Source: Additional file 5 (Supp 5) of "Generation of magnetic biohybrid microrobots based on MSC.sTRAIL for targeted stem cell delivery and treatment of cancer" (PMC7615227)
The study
The authors load cultured human mesenchymal stromal cells (MSCs) with 1 µm silica-coated iron oxide magnetic particles, aiming to make cells that can be steered magnetically, and test steering, viability, transgene expression and migration.

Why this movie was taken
It is part of the magnetic guidance tests. Harvested, loaded cells are exposed to rotating magnetic fields in an MFG100 system and filmed with an optical camera; the images are greyscale, with no fluorescent marker. The movie is made of slides. One has four panels labelled 1.25, 2.5, 5 and 10, the particle loading concentrations (ng/ml in the figure legend; the methods give µg/ml). Another has three panels labelled 5, 10 and 15 mT, the field strength (10 Hz in the matching graph). Panels are marked 4X. There is no clock or scale bar in the frames seen; other slides may occur between these two. The caption does not say whether the cells carry a transgene.

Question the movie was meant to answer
How, if at all, do the loaded cells move and spread in a rotating magnetic field, and does this depend on particle concentration or field strength?

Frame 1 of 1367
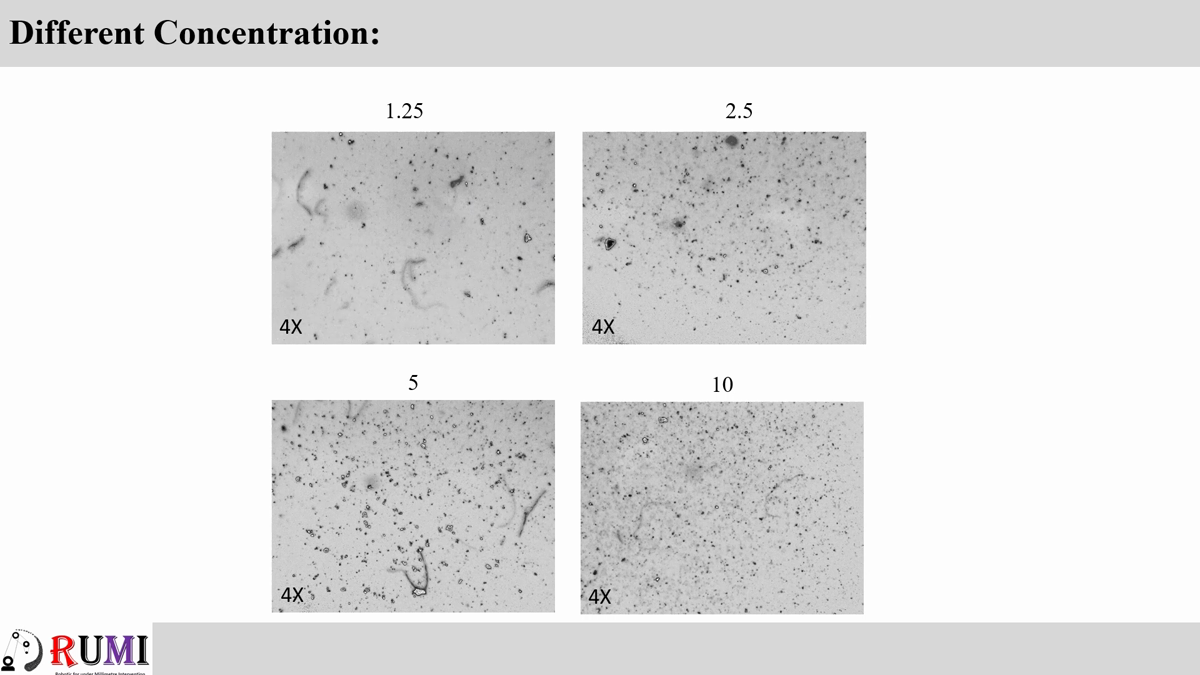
The cells here are mesenchymal stromal cells, normally spread, adherent and able to crawl on actin and focal adhesions. Harvesting releases those adhesions, so the cells round up and settle as passive bodies. During loading, 1 µm particles are probably engulfed and held in endosomes or lysosomes, while others may stick to the surface; at 4X neither can be seen. A rotating field should turn the magnetised particles, which pass torque to the cell through the membranes and cytoplasm that hold them. Near a floor, drag and friction could convert that spin into rolling. More particles per cell should give more torque, but also stronger magnetic attraction between neighbours. The four loading doses test that balance.

At this moment the cells appear dispersed, mostly as compact dark bodies, singly or in small clumps, with no spread, attached shapes and no obvious chains or swarms. Bodies are sparse at 1.25, more numerous at 2.5 and 5, and at 10 densest and mostly finer. The finest specks could be free particles or cell fragments rather than whole cells, and the unequal densities mean that dose is not the only difference between panels. One frame cannot show whether the field is on or whether any cell is moving.

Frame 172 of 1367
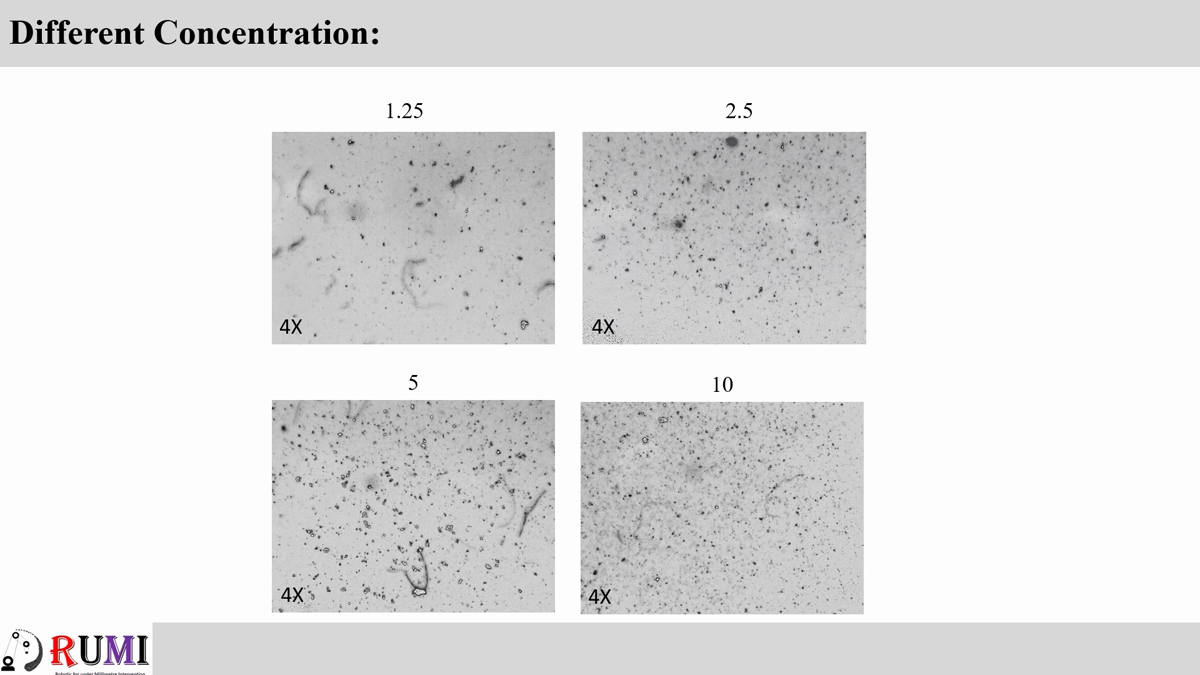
Many loaded cells and clumps now travel, probably rolling along the floor as the rotating field turns the particles they carry. At 1.25, one irregular body moves steadily in one direction, changing outline from triangular to elongated to compact, as a tumbling clump would. It is not alone: roughly a quarter of the bodies that can be followed move the same way, mostly more slowly, while nearly half hold still. At 2.5 a large dark clump then moves in the same direction and leaves the field, and many smaller bodies creep after it.

Everything at 1.25 stops at once, just as 2.5 starts, so that halt is the end of a clip and not the cells losing drive. Stillness at 5 and 10 is therefore not yet evidence of no response.

Sharply focused bodies stay put among the movers, which argues against drift of the whole view; they may be stuck, poorly loaded or dirt. Fluid flow or a field gradient could still contribute. Crawling is unlikely, since these cells are not spread.

The clump at 2.5 covers nearly three times as much distance per frame as the one at 1.25, but it is larger and darker, and typical bodies at 2.5 are no faster, so this reflects the clump more than the dose. No long chains or swarms form.

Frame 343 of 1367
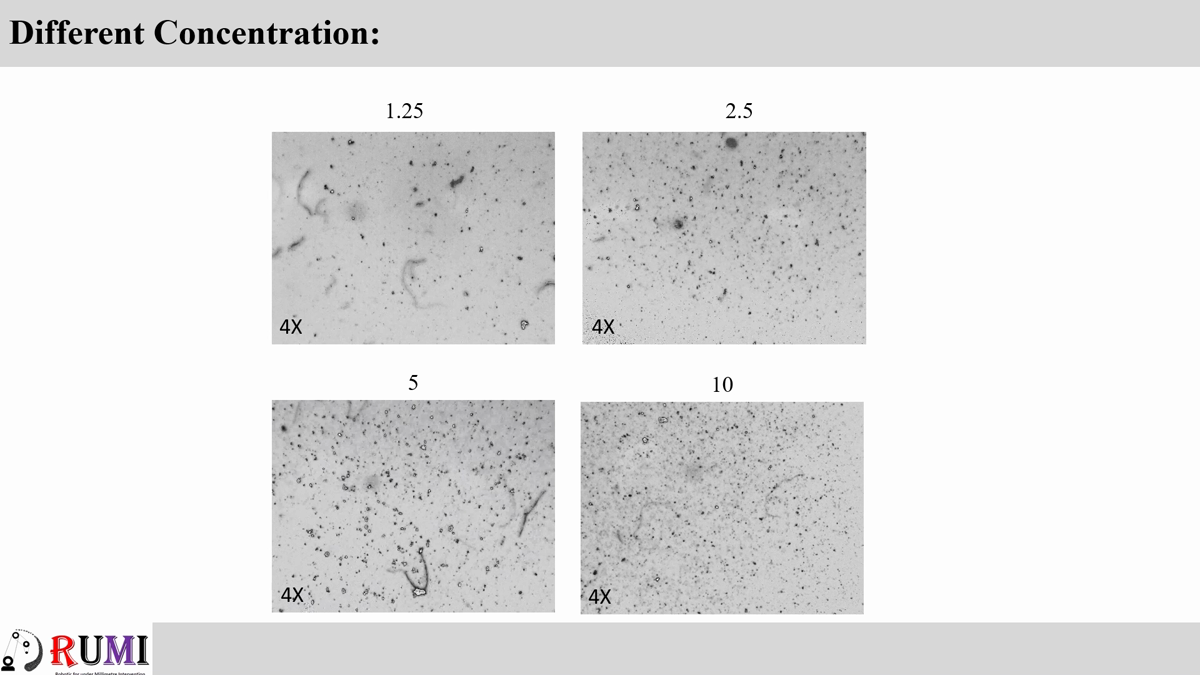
Many rounded cells or small clumps at 2.5 keep travelling, probably rolling as the rotating field twists their particle cargo. One ring-like body creeps steadily the same way throughout, while the pattern of bodies around it rearranges instead of sliding as a block. Unequal speeds would fit unequal particle uptake or floor friction, although fluid flow could also carry cells at different heights at different speeds. Small, sharp bodies that hold still among the movers again rule out drift of the view.

The bodies stay dispersed, without long chains or a swarm. A subtler change is in orientation: of the elongated bodies, about four in ten point along the direction of travel early on and just over half do by the end. This weak trend is what a field that turns magnetised pairs in a plane containing the travel direction could produce, though shear in a flow could align them too.

All motion at 2.5 then ends together, and the bodies at 5 only begin to shift by the last frame. Clips played in turn explain this better than loss of drive. The response at 5 cannot yet be judged, and the stillness at 1.25 and 10 says nothing about those cells.

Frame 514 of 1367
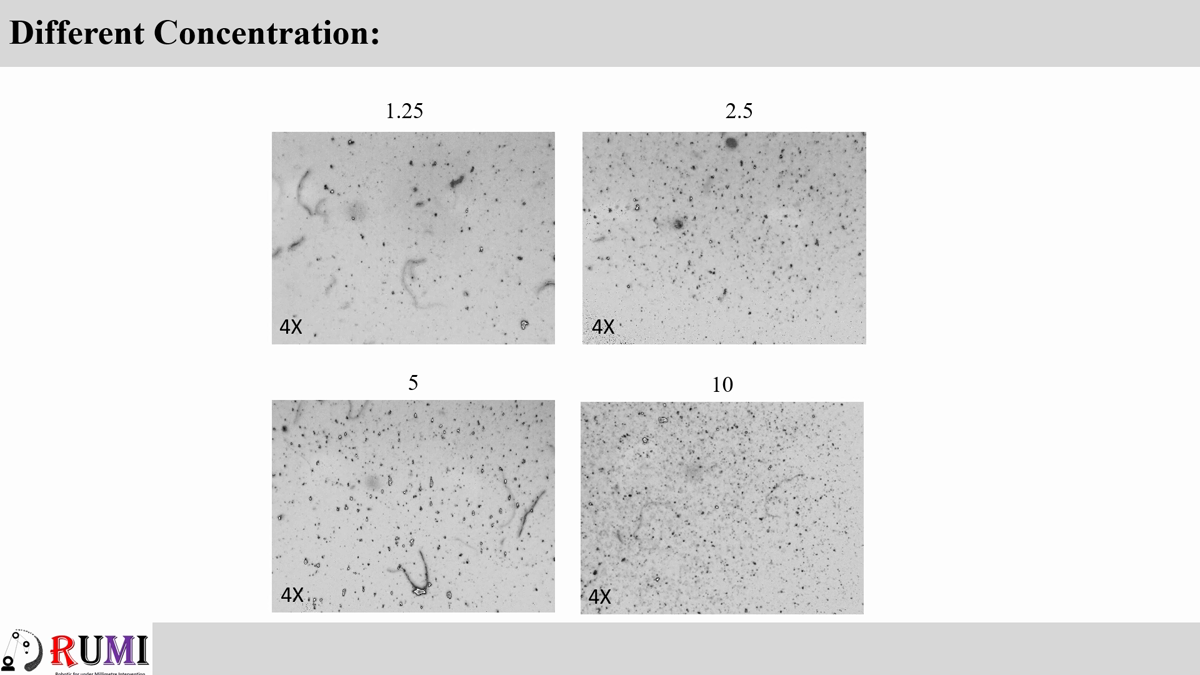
The rounded cells at 5 now travel and also reorganise: old loose groups break up while new, short units form. About four in ten of the bodies that can be followed move the same way, probably rolling under magnetic torque, and about three in ten hold still. A sharply focused V-shaped fibre and a rod, probably debris stuck to the floor, stay fixed while cells pass them. This rules out drift of the view, but not fluid flow.

Near one slow group, several bodies close up into a single elongated unit early on, and late in the interval a travelling body comes up behind and joins its end. The travellers therefore can join end to end, as attraction between magnetised neighbours would produce, though sticky cell surfaces could also hold them. Merging and departures probably both thin the field.

Elongated bodies turn to share the direction of travel: fewer than four in ten point that way before motion starts, about eight in ten near the end. Most travel far less than their own length per frame, and slow ones are aligned too, so motion blur does not explain it. A field rotating in a plane that contains the travel direction would stretch and turn such pairs this way; flow is a real alternative, since elongated particles loosely held on a wall also align with flow (PMC10620997).

No long chains or swarm form. Only 5 changes, so 10 remains untested.

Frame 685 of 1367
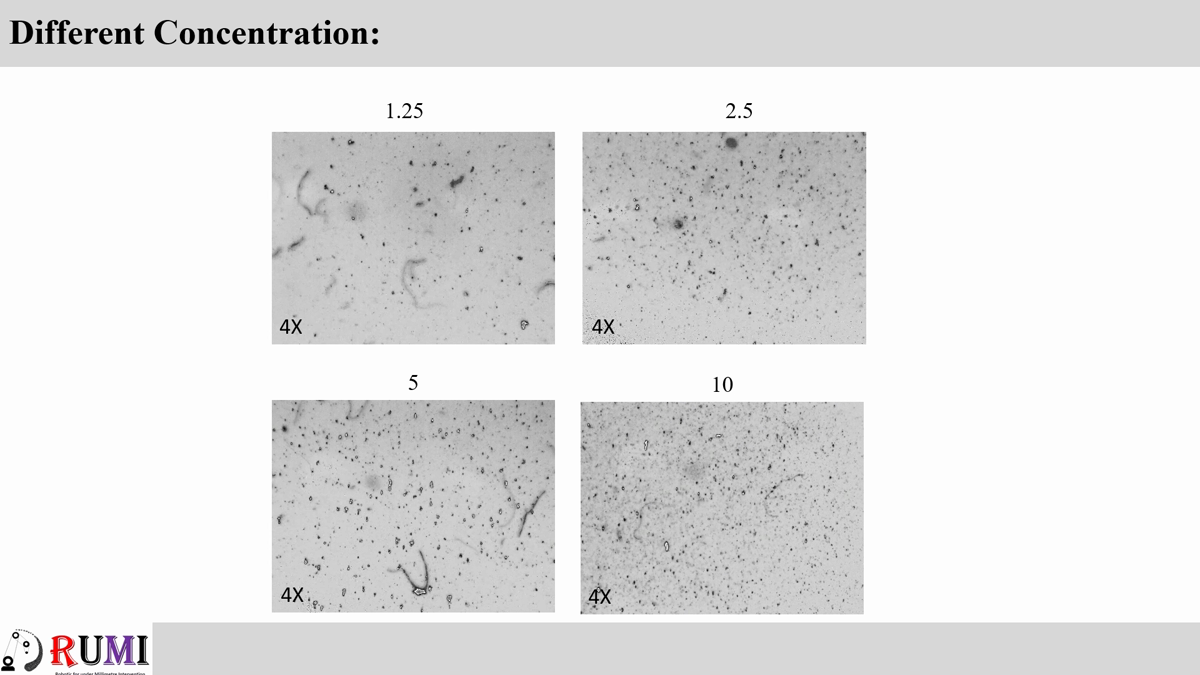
At the highest dose, 10, loaded cells or small clumps now travel too, about four in ten of those that can be followed, probably rolling under the same magnetic torque. One large ring-like body moves steadily past a similar neighbour that shifts only slightly and then stays in place, while the curved debris nearby also stays fixed. This shared direction with unequal speeds fits a common drive acting on cells with different particle loads or floor grip, and a moving view could not produce it; height-dependent fluid flow still could.

The slow neighbour changes in two steps. Its round outline first becomes an oval pointing along the travel direction, as a body turned by the field would. Then a smaller ring-like body travels up from behind and docks against it, and the two remain as one longer body. So loaded cells can pair end to end here, held by magnetic attraction, adhesion or both, and the pair does not move off.

Other elongated bodies also turn toward the direction of travel, from about two in ten before motion to over half. The large moving body alternates between compact and elongated, as a tumbling clump might.

No long chains or swarm form. All four doses have now shown movement, but different clumps and unknown playback speeds prevent a firm dose ranking.

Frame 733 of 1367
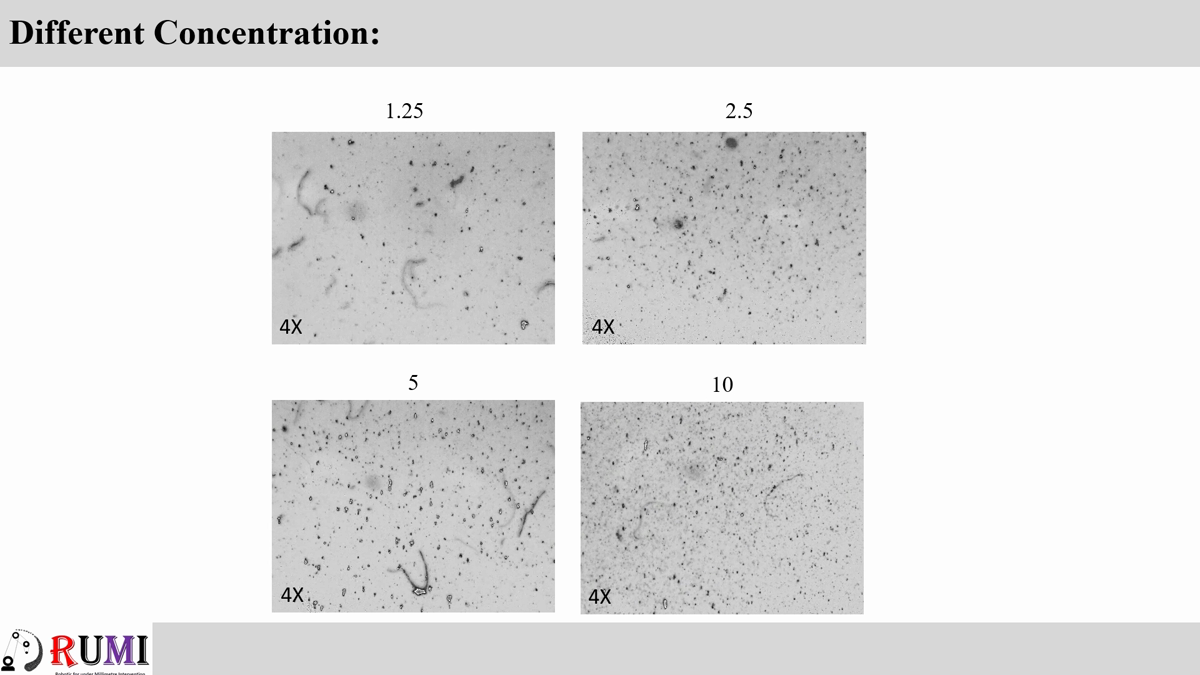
At 10, the leading ring-like body, a loaded cell or small clump, keeps a nearly straight course at roughly constant pace and almost reaches the edge of the field. At this scale drag swamps inertia, so steady speed means a steady drive, as continuous field rotation would supply, although constant flow could do the same. Its outline alternates between long, compact and irregular, which strengthens the case for tumbling. These frames are too sparse to count turns or compare them with the field frequency.

A smaller body creeps the same way at less than half that pace, while the curved debris stays fixed. The pair that formed when a traveller docked onto the stationary ring-like body stays together and stays put, long side along the direction of travel. Adding a partner that had been moving did not free it, so floor adhesion probably outweighs the drive on both. Lasting contact also shows that meeting a neighbour can end a cell's journey.

The leader itself passes its neighbours without joining, and no long chains form. The other doses stay still because their clips have ended.

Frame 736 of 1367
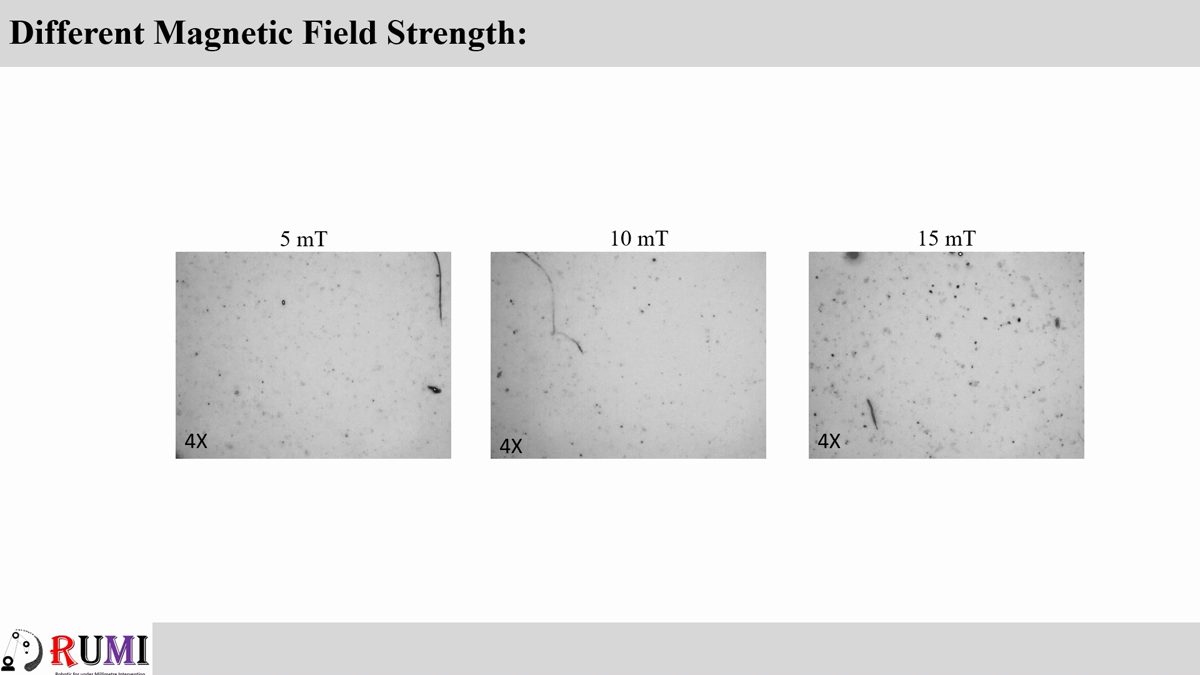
The system is now a new set of loaded cells, tested for field strength instead of particle dose, so the sudden change in scene is a new slide and not a cell response. Stronger fields should twist the particle cargo harder. If a cell already keeps step with the field (10 Hz in the matching graph), extra torque should add little rolling speed. If drag or floor adhesion makes it slip behind, a stronger field should help it turn and travel.

The cells start dispersed at all three strengths, without chains or swarms. Compact dark bodies are sparse at 5 and 10 mT and more numerous at 15 mT, and one distinct ring-like body at 5 mT is probably a rounded cell or small clump. Many faint specks may be particles, fragments or out-of-focus cells. The sharp fibres, probably debris, can serve as fixed references. Each panel shows a different field of cells, at a dose not stated here, and motion cannot yet be judged.

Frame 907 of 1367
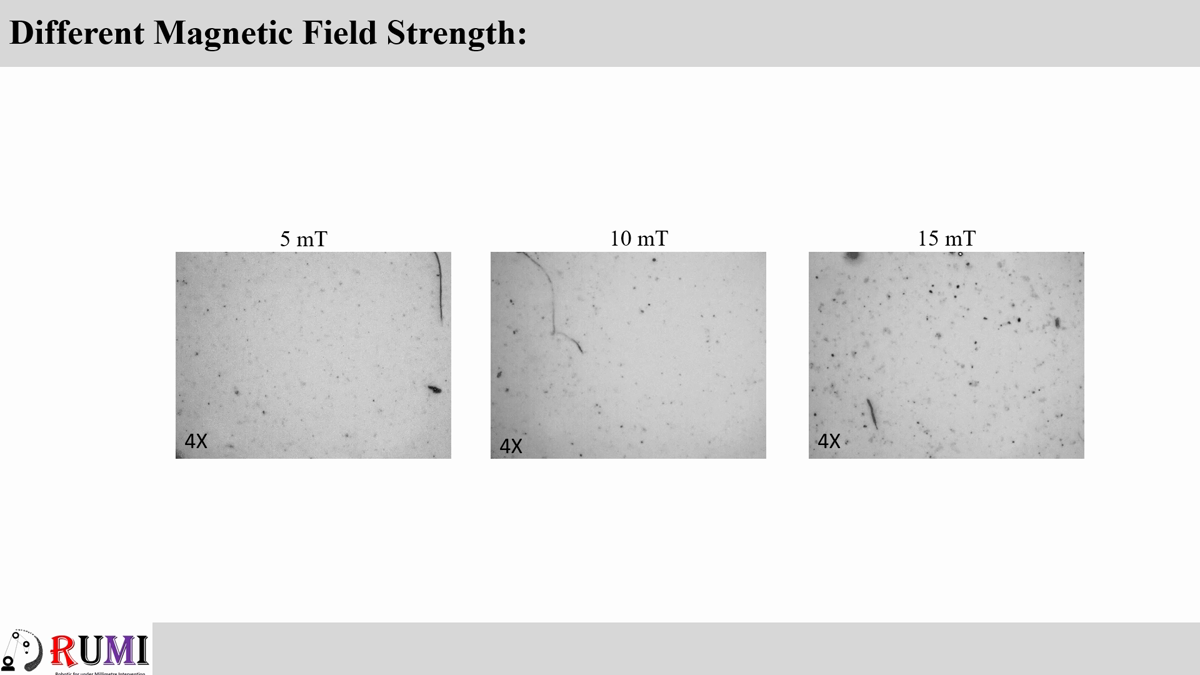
At 5 mT, the weakest field shown, the ring-like cell or small clump now travels, probably rolling as the rotating field twists its particle cargo. It crosses most of the field on a nearly straight path in roughly equal steps, then leaves over the edge its course was leading to. The steady pace suggests that even this field supplies enough torque to overcome drag and floor friction in this body. Its outline shifts between elongated and compact, as tumbling would produce, though turns cannot be counted.

Two smaller bodies travel the same way at less than half its pace. One runs into a stationary body, overlaps it, then emerges beyond and continues, leaving that body behind, until it reaches a second, fainter one and stops there. Contact with something fixed can thus delay or end a journey, through adhesion or friction, and the outcome differs between encounters.

Most other bodies hold their places, as do the fibre and the dark debris, so the view is not drifting. They may be stuck, carry few particles or not be cells at all. Flow past attached neighbours remains possible.

No chains or swarm form. The 10 and 15 mT panels stay still, awaiting playback, so field strengths cannot yet be compared.

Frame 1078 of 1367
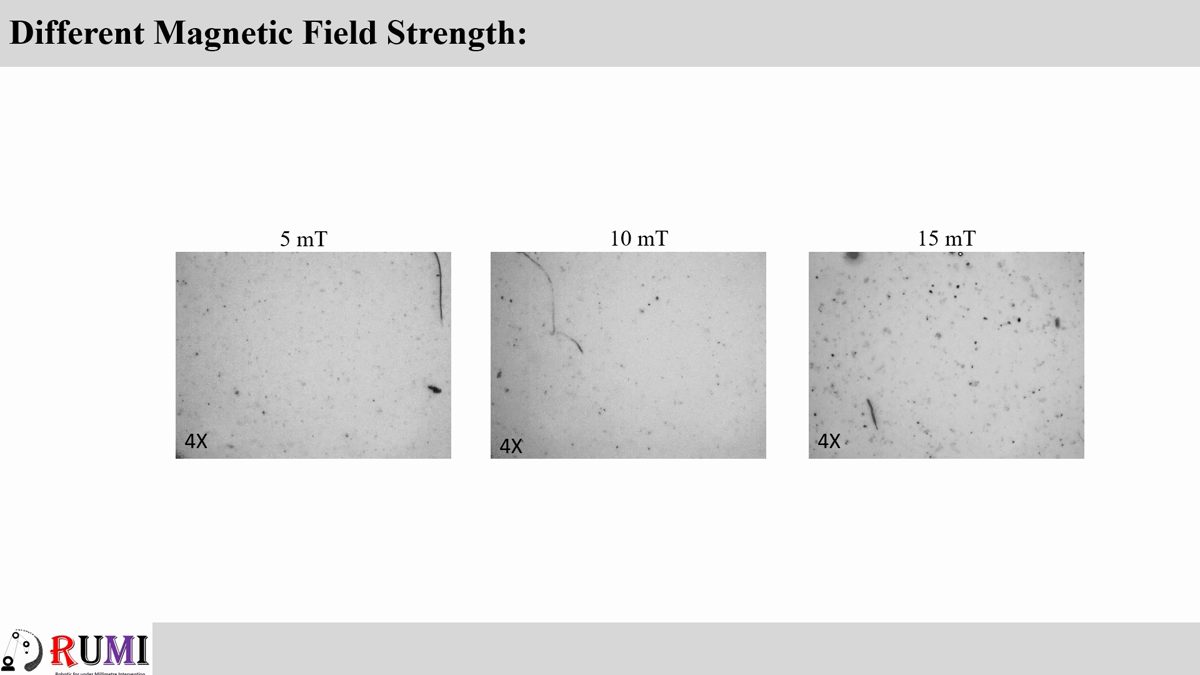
Loaded cells at 10 mT now respond. A dark, compact body, a rounded cell or small clump, travels at a nearly constant pace on an almost straight path, probably rolling under torque from its particle cargo, as expected where drag balances a continuous drive. Its outline stays mostly compact, so rotation cannot be read from its shape. Its stillness early in this interval is only the clip waiting to play, so it is not a look at cells with the field off.

A second body then enters over the edge and moves the same way about three times as fast, drawing level with a stationary one. At the same field strength, then, drive or grip differs several-fold between bodies, probably through particle load, clump size or contact with the floor. Several smaller bodies creep in the same direction too.

The first body ends close beside two stationary bodies without visibly speeding up or veering toward them. Any magnetic attraction at this spacing is therefore too weak to bend its course; dipole attraction falls off steeply with distance.

Fibres and several bodies stay fixed, ruling out drift of the view but not flow past stuck cells. The 5 mT clip has finished and 15 mT has not started, so field strength cannot be ranked.

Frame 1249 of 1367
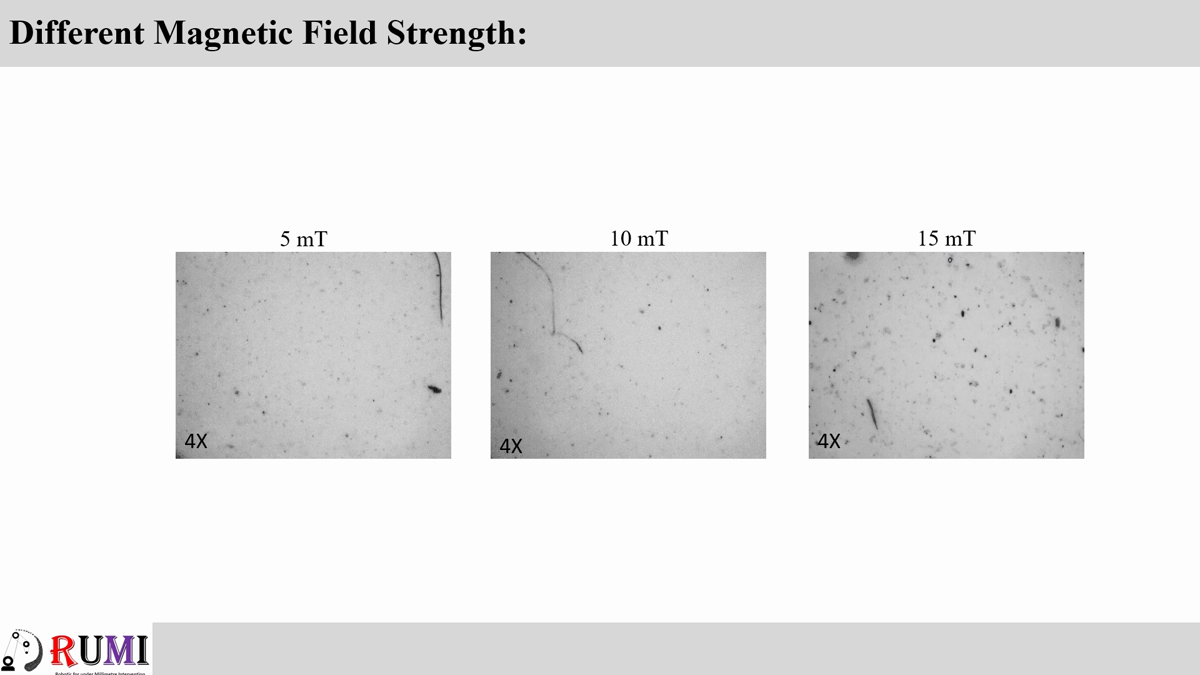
Loaded cells at 15 mT, the strongest field shown, now respond too, and what they meet strongly shapes how far they go. Once this clip plays, several dark bodies, probably rounded cells or small clumps, move the same way, probably rolling under magnetic torque. The rod-like debris and several compact bodies stay put, so the view is not drifting, but flow past stuck cells is still possible.

A faster ring-like body catches up with a slower dark one from behind and the two join end to end, long axis along the direction of travel. The joined unit then shortens in outline and almost stops. Magnetic attraction or cell adhesion could hold the two together, and the shorter outline would fit a pair tipping up or packing closer.

Another body travels until it lies against a stationary one, then nearly stops, while the leading body keeps going over the same period. Local contact, not loss of the field, must therefore cause that slowing.

At 10 mT, the dark body passes the two small stationary ones on a nearly straight line at unchanged pace, and the faster body also leaves its stationary neighbour behind, so attraction at those distances is weak. No long chains or swarm form. All three strengths have now shown movement, but unknown playback speed and cell loading prevent ranking.

